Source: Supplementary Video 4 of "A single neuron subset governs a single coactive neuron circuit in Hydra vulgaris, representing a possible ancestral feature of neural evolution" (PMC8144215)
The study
The authors made transgenic Hydra (strain AEP) that express the calcium indicator GCaMP6s under the regulatory regions of the neuropeptide gene Hym-176A or its paralogs B, C and D. They image each molecularly defined neuron subset and ask what it does in the animal.

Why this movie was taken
It is the low-magnification view of the Hym-176D::GCaMP line (F0 polyp), which labels ectodermal neurons of the peduncle, the lower part of the polyp (subset ec5). No drug treatment is mentioned. The signal is shown in grey; a labelled neuron becomes brighter when its calcium rises. The animal lies between two glass slides with a 0.1 mm spacer, under a fluorescence dissection microscope. Single panel, recorded at 30 ms per frame and played at 4 x real time. The frames shown have no clock, scale bar or labels; the line is identified from the file number and caption only.

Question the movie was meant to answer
When and where does the signal of the labelled neurons change, and is there any relation to the animal's shape or movement?

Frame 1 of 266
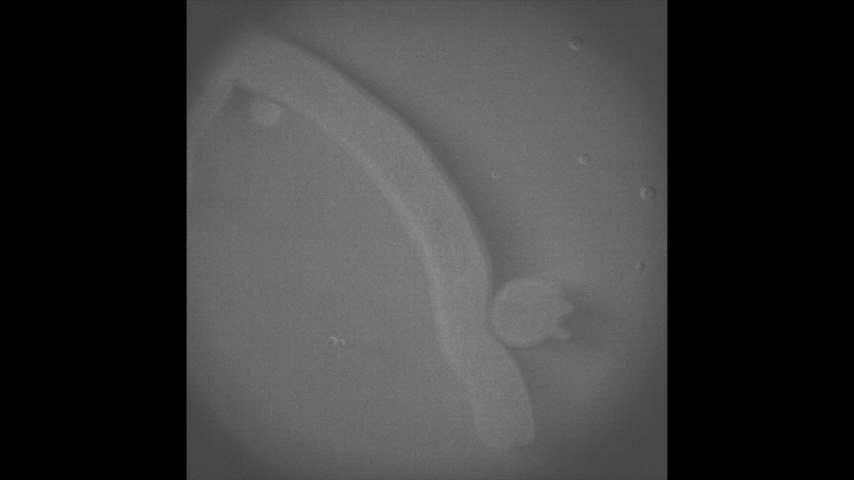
This Hydra polyp is a two-layered tube, with ectodermal and endodermal epithelial muscle around a water-filled gut. Ectodermal muscle fibres run lengthwise and shorten the body, while endodermal fibres run around it and narrow the tube. Between these cells, a diffuse nerve net paces spontaneous behaviour, and in other Hydra studies synchronous firing in part of that net accompanies body contraction. The Hym-176 peptide itself was shown in earlier work to contract ectodermal muscle, especially in the peduncle. Here GCaMP6s reports calcium in the Hym-176D neurons (ec5) of the peduncle, so the movie asks whether they fire together, and whether that firing is tied to shortening.

The polyp now looks relaxed: its column is long, slender and gently curved. A bud with short tentacle rudiments sits on its flank. Because buds form just above the peduncle, the stretch from the bud to the blunt end is probably peduncle and basal disc, with the head toward the sharp bend at the far end, where the narrow process may be a tentacle.

No neurons stand out above the faint, even glow of the tissue, so the ec5 cells are probably at low resting calcium. Patchy transgene expression in an F0 animal or low magnification could also hide them.

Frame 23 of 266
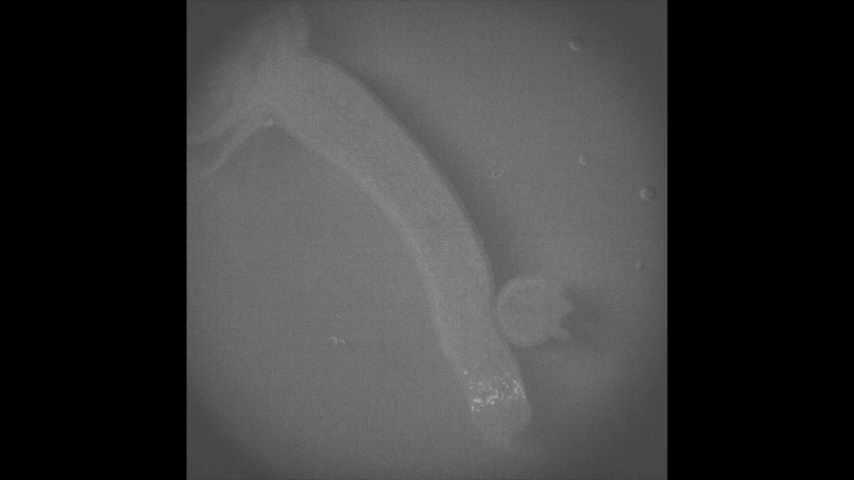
The ec5 neurons have fired together and the polyp has begun to contract. The peduncle stayed dark until, within about four frames, dozens of Hym-176D cells brightened as a band between the bud and the basal disc, with no visible wave across it. Such near-simultaneous calcium rises suggest tight coupling or a shared input; in other work, peduncle neurons are joined by innexin-2 gap junctions and help pace contraction bursts (PMC3882753). The cells stay bright through the current frame, from repeated spiking, slow GCaMP6s decay, or both.

The peduncle starts to shorten at once: the spacing of ec5 cells along the body axis falls by about a seventh between frames 14 and 23. The basal disc narrows to a tip that stays where the foot was resting, so the foot is probably still stuck down there.

The head has barely shifted when the neurons first appear; it then draws in steadily, bringing several tentacles into view and confirming that end as the head. The upper column shortens and widens, as expected when lengthwise ectodermal muscle squeezes a fluid-filled tube. Because shortening reaches well beyond the labelled band, unlabelled body-column neurons are probably active too; ec5 and the column's ec1 cells form one contraction circuit in other studies (PMC10942621). The order fits ec5 helping to drive contraction but does not prove it.

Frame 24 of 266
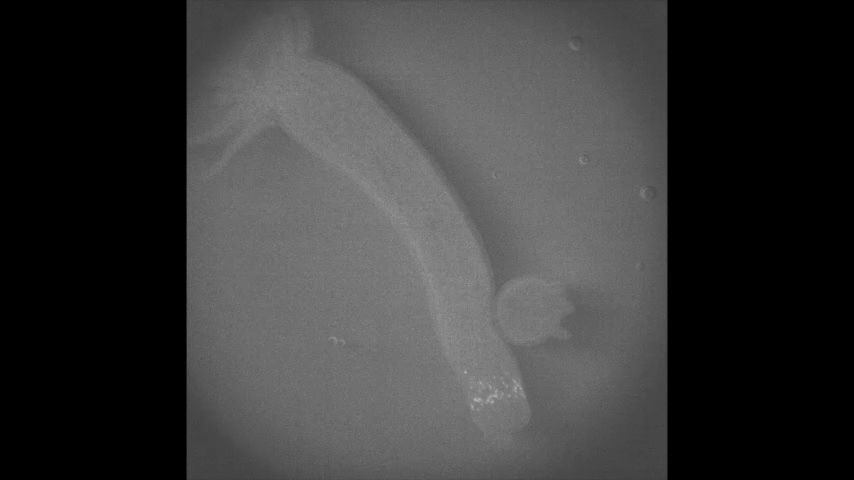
The polyp is still contracting while calcium in the ec5 neurons stays high. The same Hym-176D cells are lit in the same band, with no clear new recruitment and no spread toward the bud or basal disc. One frame, about 0.12 s, is too short to tell renewed spiking from slow GCaMP6s decay.

The head and tentacle bases draw slightly further toward the foot, while the bud and individual ec5 cells barely move, so most of this small step is taken up by the column above the bud. Lengthwise ectodermal muscle there is probably still pulling, driven by unlabelled neurons.

The peduncle has been shortening slowly since ec5 fired, but a single frame adds too little to measure. The narrow tip of the basal disc still sits where the foot was resting, so the foot probably remains attached and acts as the anchor.

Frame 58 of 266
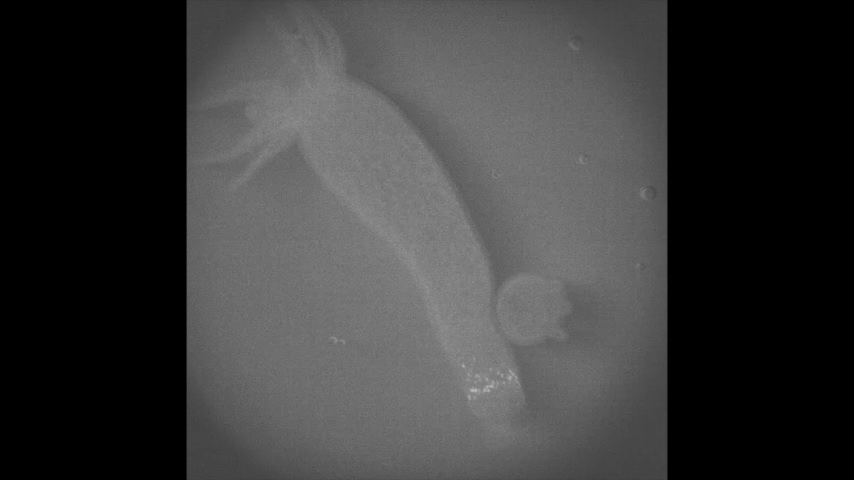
The ec5 neurons have fired together a second time, and the peduncle now shortens with them. After frame 24 the calcium signal in the Hym-176D cells fades step by step, becoming faintest around frames 48-55, then the same band jumps up at about frame 57, some 5 s after the first firing. The fade is probably calcium clearance plus slow GCaMP6s decay. The rise across the whole band implies a fresh shared or coupled discharge, so the contraction appears to be built from repeated pulses.

The upper column keeps shortening and widening while ec5 calcium falls, consistent with muscle tension outlasting the neural signal or with unlabelled neurons still firing. The peduncle behaves differently: its ec5 cells keep almost the same spacing from about frame 30 to frame 56, and the basal disc stays joined by a narrow neck to a faint spot where the foot had rested. As ec5 brightens again, the cells crowd closer along the axis and the band starts toward the nearly stationary bud. This timing supports ec5 driving peduncle muscle, though a common input to both the peduncle and the column would look the same.

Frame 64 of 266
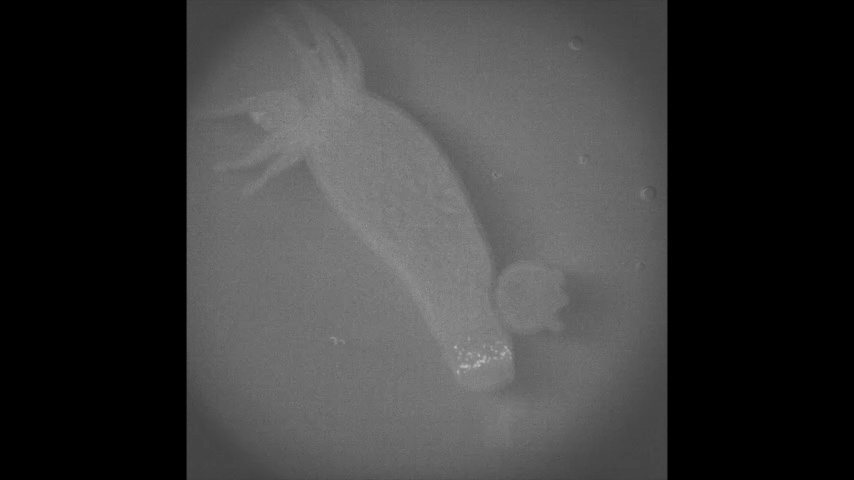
The peduncle is contracting fast while calcium in the ec5 neurons stays high, and the foot comes loose. The same Hym-176D cells remain bright in every frame, without a clear dip, new recruitment or spread, so this looks like the plateau of the second discharge. Closely spaced spikes or slow GCaMP6s decay could both sustain it.

The polyp shortens from both ends: the head draws in and the upper column thickens, while the basal end and labelled band travel farther toward the head than the bud does. At about frame 60 the basal disc parts from the spot where it had been held, leaving a faint blurred patch that stays behind, perhaps adhesive mucus or something lying under the foot. Once free, the whole lower end jumps headward as lengthwise ectodermal muscle pulls.

The peduncle shortens within the labelled band as well as above it: the spacing of ec5 cells along the axis drops by about a fifth, and the gap to the bud also narrows. The contracting tissue therefore includes the region of the ec5 cell bodies, where their processes or peptides could act directly.

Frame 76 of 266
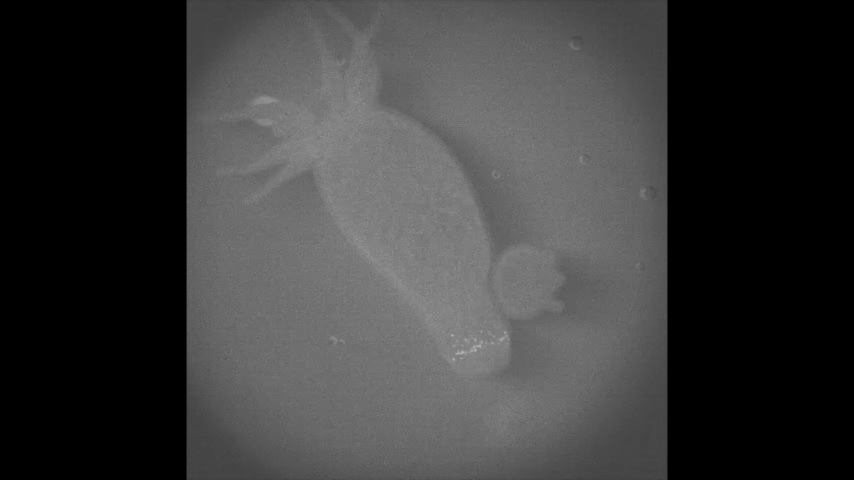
The ec5 neurons are coming down from their second discharge, and the lower end of the polyp slows with them. The whole Hym-176D band dims gradually without a new rise, though many cells remain visible, as expected if firing has stopped or slowed and calcium is clearing through slow GCaMP6s decay.

The foot, labelled band and bud travel headward together until about frame 70, then nearly stop. Because bud-to-band spacing and the spacing of ec5 cells hardly change, the peduncle is mostly holding its shortened length while the column above the bud pulls it along. The head keeps drawing in and the upper column broadens further, so muscle tension there outlasts the ec5 peak, through slow relaxation or continued firing of unlabelled neurons.

Peduncle shortening thus stops as ec5 calcium falls, but the gained shortening is not given back: ec5 calcium goes with the act of shortening rather than with the length itself.

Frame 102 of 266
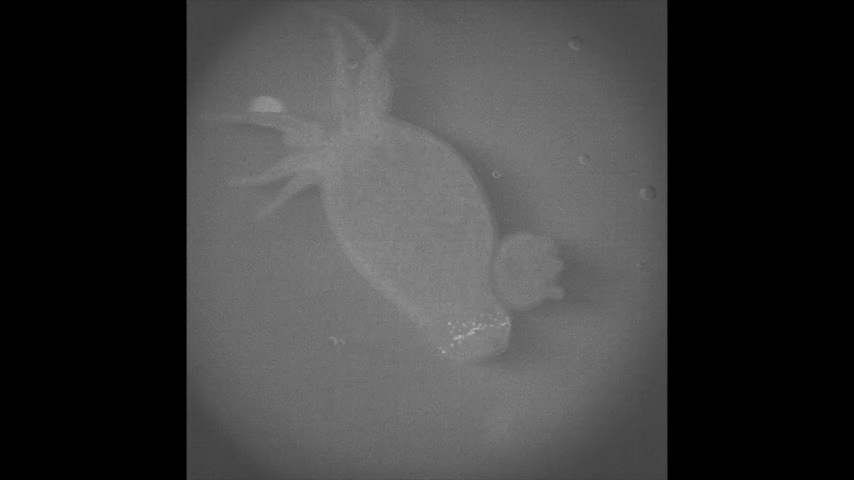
The ec5 neurons have fired a third time, and the lower polyp shortens again with them. The Hym-176D band fades further to about frame 82, brightens throughout at about frame 84, stays bright to about frame 93, then dims. The same cells take part without a visible travelling wave, which fits another coupled or shared volley, followed by calcium clearance.

The foot and bud were nearly still beforehand. Most of their renewed headward movement falls between about frames 84 and 93, then slows as ec5 fades. The band travels farther than the bud and its cells crowd closer along the axis while spreading sideways, so the peduncle shortens and widens, as expected when lengthwise muscle squeezes a fluid-filled tube. The step is only about a quarter as large as after the second volley, when the foot came loose. This repeated pairing strengthens the link between ec5 and peduncle contraction, though a common driver remains possible. Meanwhile the head draws in steadily, probably under unlabelled neurons or lingering muscle tension.

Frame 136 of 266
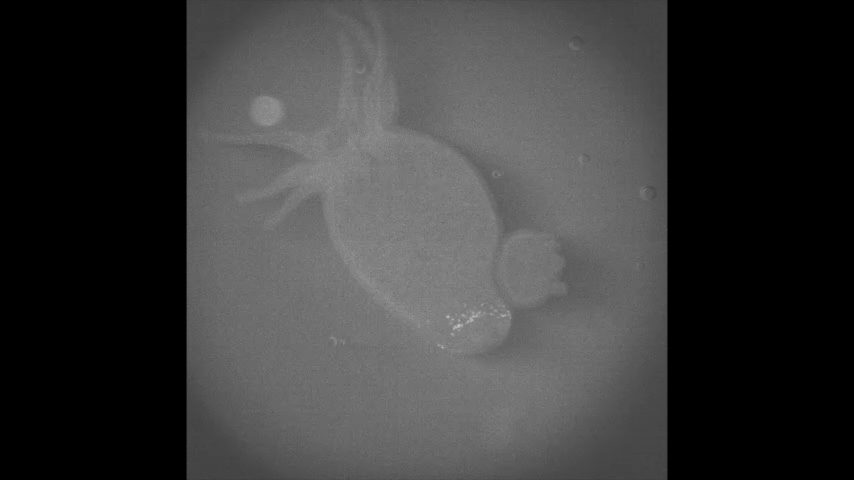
The ec5 neurons have fired twice more, a fourth and a fifth time, while the polyp continues to shorten more slowly. The Hym-176D band was fading at frame 102; it jumps up across all its cells at about frame 107 and again at about frame 123, each time within a few frames, and is fading from the fifth volley now. The intervals have narrowed to about 2.8 and then 1.9 s, so each volley arrives before GCaMP6s has decayed far and the band never goes dim. The contraction is being paced by a quickening train of shared discharges, the pattern other work calls a contraction burst (PMC8324302).

The foot and labelled band step headward after each volley, roughly a half and a third as far as after the third one, while the bud shifts little, so the peduncle shortens slightly more. The head draws in steadily and the column becomes more barrel-shaped, with gut fluid presumably pushing the wall outward as lengthwise muscle pulls. The tentacles stay extended and ride along with the head, so this contraction mainly involves the body column. The smaller steps suggest that the peduncle is nearing its shortest length, or that its muscle responds less.

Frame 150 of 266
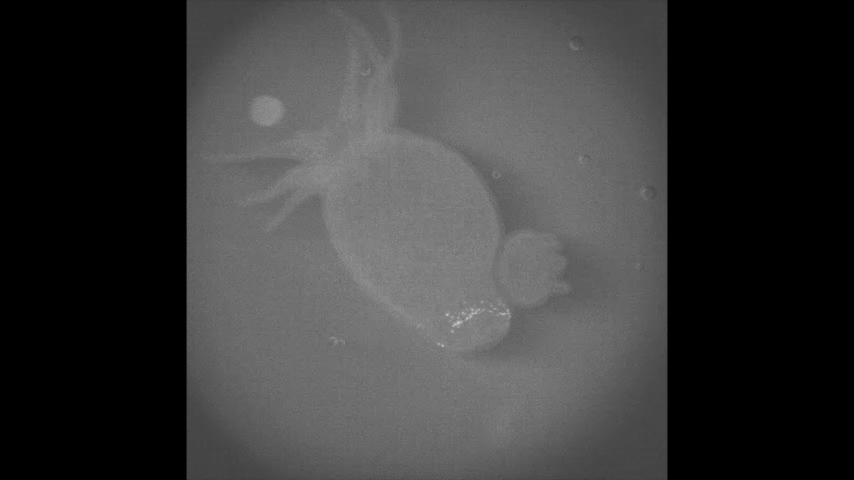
The ec5 neurons have fired a sixth time as the polyp nearly reaches a contracted hold. The same Hym-176D cells fade until about frame 139, brighten together at about frame 140, peak near frames 143-146 and have begun to fade again. This volley follows the last by about 2 s. The foot and labelled band edge headward by only about 1% of body length after it, while the bud and barrel-shaped column hardly move. Each ec5 volley therefore now buys very little shortening. The peduncle may be near its shortest, or muscle pull may be balanced by gut-fluid pressure and the stretched wall.

The tentacles are what still moves most. One side tentacle swings steadily footward while those on the opposite side of the head sweep the other way, so they splay apart. Simple drag on a retreating head would leave them trailing forward, so tentacle muscle, or a change in the head's shape tilting their bases, is more likely. Their motion is smooth and does not step with the ec5 volley, so these neurons probably do not direct it.

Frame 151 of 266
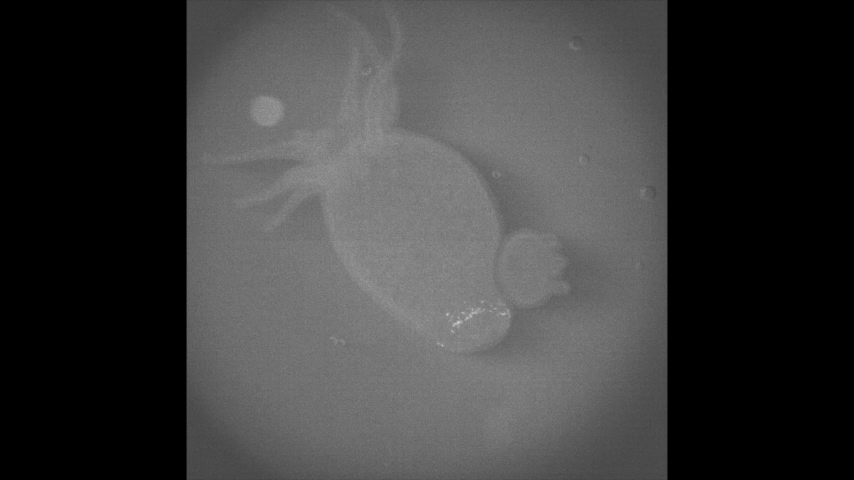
The polyp stays in its contracted hold, with no clear change over this single frame. The same Hym-176D cells remain lit in the peduncle at about the same brightness, and the foot, bud and barrel-shaped column keep their positions. The ec5 neurons therefore still have raised calcium without measurable shortening, which fits muscle tone balanced against gut-fluid pressure and the stretched wall. One frame is too short to tell fresh spikes from slow GCaMP6s decay.

The tentacles stay splayed, and any further swing is too small to separate from the change in image sharpness between these frames, so it gives no evidence of new tentacle muscle activity.

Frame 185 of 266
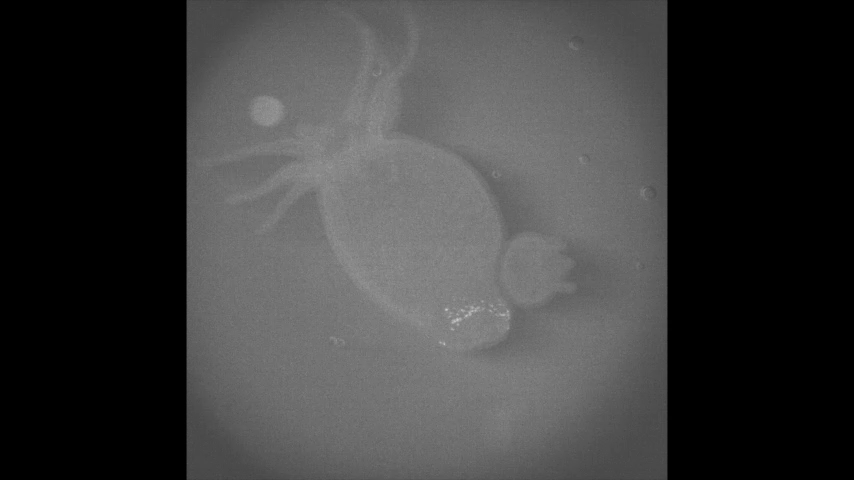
The ec5 neurons keep firing shared volleys while the polyp holds its contracted length. The Hym-176D band fades to about frame 158, jumps up at about frame 159 and peaks near frame 163, then fades steadily to about frame 183 and is rising steeply again now. These are the seventh volley and the start of an eighth. The same cells change together and the rises are as abrupt as the earlier ones, so they are new discharges. The intervals are lengthening, to about 2.3 and then 3 s, and the fades between them deepen, so the burst is slowing.

The seventh volley still nudges the labelled band headward, by about 1% of body length, but the foot hardly moves. The column widens slightly without clear net shortening: the head tilts, one shoulder settling footward as the other lifts away, and the bud shifts outward. Lengthwise muscle probably maintains tone against gut-fluid pressure, with little shortening left for ec5 activity to produce.

The tentacles continue to swing slowly as the head tilts, those on one side footward and those on the other headward. Tilting of their bases therefore explains part of the motion; it is steady and does not step with the ec5 volleys.

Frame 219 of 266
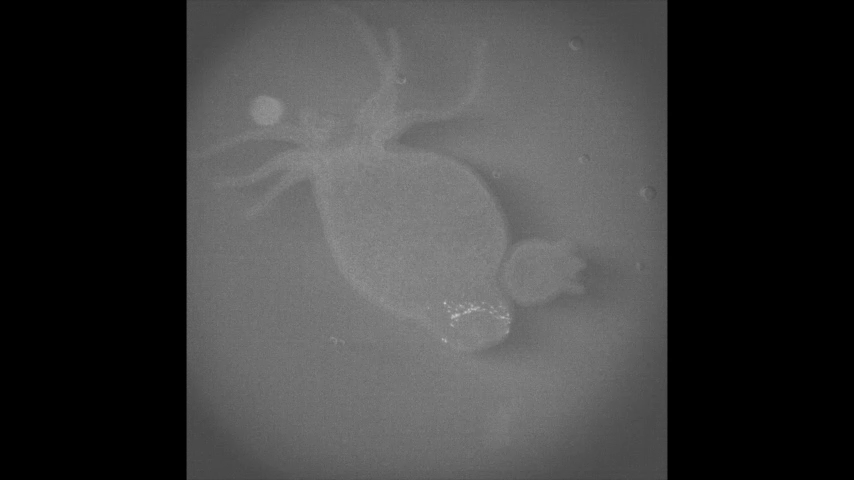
The ec5 neurons complete their eighth volley and fire a ninth while the polyp stays at its contracted limit. The Hym-176D band peaks near frames 187-191, dims together to a low near frame 208, and is bright again throughout at frame 213, about 3.4 s after the eighth rise began. The same cells take part without a visible wave, and slow GCaMP6s decay cannot produce the rise. The interval is again longer and the trough deeper than before, so the burst is still slowing.

The band shifts only slightly headward with the rise and the basal end does not follow, so this volley has little mechanical effect. The column widens by about 4% and pushes the bud outward without clear further shortening. It flattens below the head on one side because the head goes on tilting: that shoulder drops as the opposite one lifts. Unlabelled body-column neurons or persistent muscle tension probably sustain the broad shape, with gut fluid bulging the wall.

One tentacle on the dropping side peels away from its neighbours and bends strongly near its base, mostly after frame 196. Head tilt carries its base that way, but neighbouring tentacles bend much less, so local tentacle muscle probably adds to it. Its bend begins while ec5 is dimming, which argues against ec5 control.

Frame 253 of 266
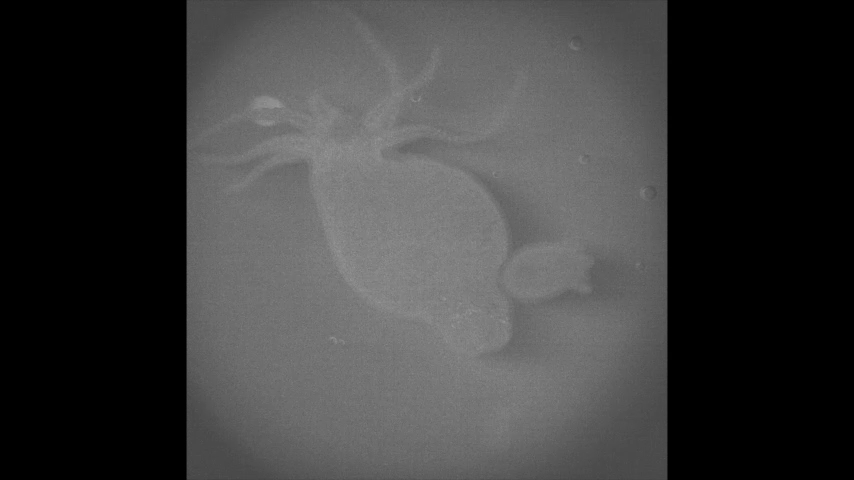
The ec5 neurons are falling silent, and the polyp begins to relax. The Hym-176D band is still bright at about frame 225, then dims across all its cells without recovering until only a faint arc remains. By now about 5 s have passed since the ninth volley began, longer than the recent intervals, so the contraction burst is probably ending. The fade fits clearance of calcium and slow GCaMP6s decay with no new shared volley.

The basal end moves outward from the bud, a narrower peduncle re-forms beside the broad column, and the ec5 cells spread apart again along the axis before they fade. Together with the lifting of one shoulder this lengthens the body by about 4%, though the column stays broad and the polyp is far from re-extended. Muscle tension in the peduncle is therefore easing within about 2 s of the last volley. The bud lengthens and narrows gradually, suggesting its own lengthwise muscle is relaxing, with pressure from the shared gut fluid possibly helping.

Tentacles on both sides of the head turn in the same rotational direction, as the opposite shifts of the two shoulders also do, so head tilting now explains more of their motion than independent tentacle muscle.

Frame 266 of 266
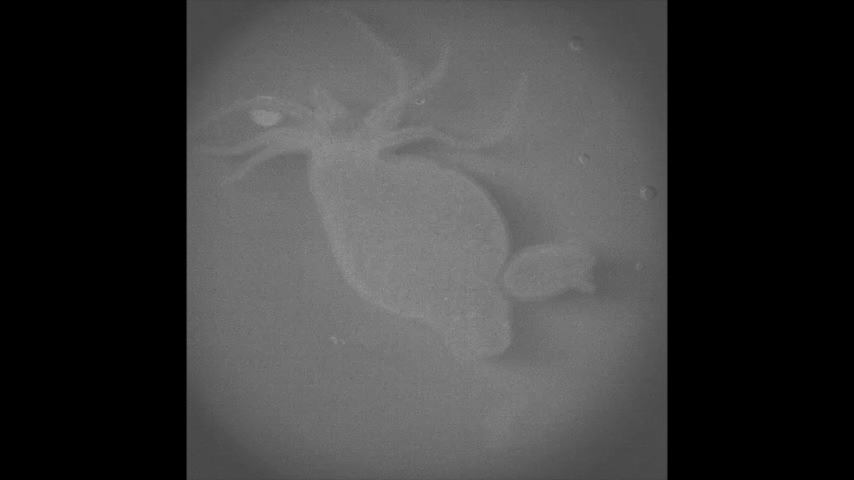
The ec5 neurons are back to rest, and the polyp has started to re-extend although it is still mostly contracted. The last Hym-176D cells fade gradually to a few faint points in the peduncle, with no new shared rise, so the band returns to about its resting darkness at the start.

The foot continues to move outward, the peduncle becomes a more distinct narrow stalk, and the column thins by about 2%, while the body lengthens by about 3%. This slow change fits decay of tension in lengthwise muscle, with endodermal circular muscle perhaps beginning to squeeze gut fluid along the tube. Body shape still lags well behind ec5 calcium: the signal is gone while most of the shortening remains. Across the movie, ec5 volleys come with steps of peduncle shortening, and lengthening appears only once they stop, but calcium does not track posture; causation remains untested.

Tentacles around the head keep turning slowly in the same direction, which favours continued head tilting.

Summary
Hydra shortens when lengthwise ectodermal muscle pulls against gut fluid, so the column widens. The Hym-176D neurons (ec5) form a band in the peduncle, and GCaMP6s reports their calcium. At frame 1 the polyp is long and the band is dark. At about frame 13 dozens of ec5 cells brighten together, and the peduncle and then the head start to draw in. Eight more shared volleys follow, at about frames 57, 84, 107, 123, 140, 159, 184 and 212, each a sharp rise and a slow fade. Intervals narrow from about 5 s to 2 s by the middle of the burst, then lengthen to about 3.4 s. During the first volley the foot is held at its tip; during the second it comes loose (about frame 60) and the lower end jumps headward. Later volleys bring ever smaller steps. The column is barrel-shaped by frame 136 and holds from about frame 150. After the ninth volley ec5 fades to rest by about frame 255, and slow lengthening begins. At 30 ms per recorded frame and 4 x playback, one movie frame is about 0.12 s and the movie about 32 s.

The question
Largely answered. The signal changes only in the peduncle band, and its cells rise and fall together in nine volleys. Each volley from the second on comes with a headward step of the band, and the first with crowding of its cells; between volleys the peduncle mostly holds. The relation is therefore to the act of shortening, not to length. The column keeps shortening while ec5 dims (frames 24-56), volleys late in the burst move little (frames 140-219), and ec5 is nearly dark while the body is still short (frame 266). Relaxation starts only as the volleys stop: from about frame 219 to frame 266 the body lengthens by about 7%. One animal and one contraction, without perturbation, cannot show whether ec5 drives muscle or shares its input with the rest of the contraction circuit. Full re-extension is not shown.

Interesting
1. Similar calcium rises produce shrinking steps: the band moves about 17% of contracted body length after the second volley, 5% after the third, 2% after the fourth and fifth, and 1% after each later one. The peduncle may be at its shortest, or its muscle response may weaken. I am confident of the pattern, not the cause. Image ec5 and muscle calcium together, and stimulate ec5 optogenetically at different body lengths.

2. The bud is round while the parent is long (frame 1) and lengthens while the parent stays contracted (frames 150-266). Parental gut pressure could inflate it, or its own muscle could relax independently. The shape change is clear, but rotation could contribute and the mechanism is a guess. Image muscle calcium in both, and repeat after tying off the bud base.

3. The foot stays joined to one spot through the first volley and parts from it early in the second (about frame 60), leaving a faint fixed patch. The stronger pull may have broken the attachment, or the basal disc may have let go. This would explain why the second step is so large. I am fairly confident of the release; the nature of the patch is unknown. Film the basal disc from the side with a label for adhesive mucus, and compare volleys in attached and free polyps.

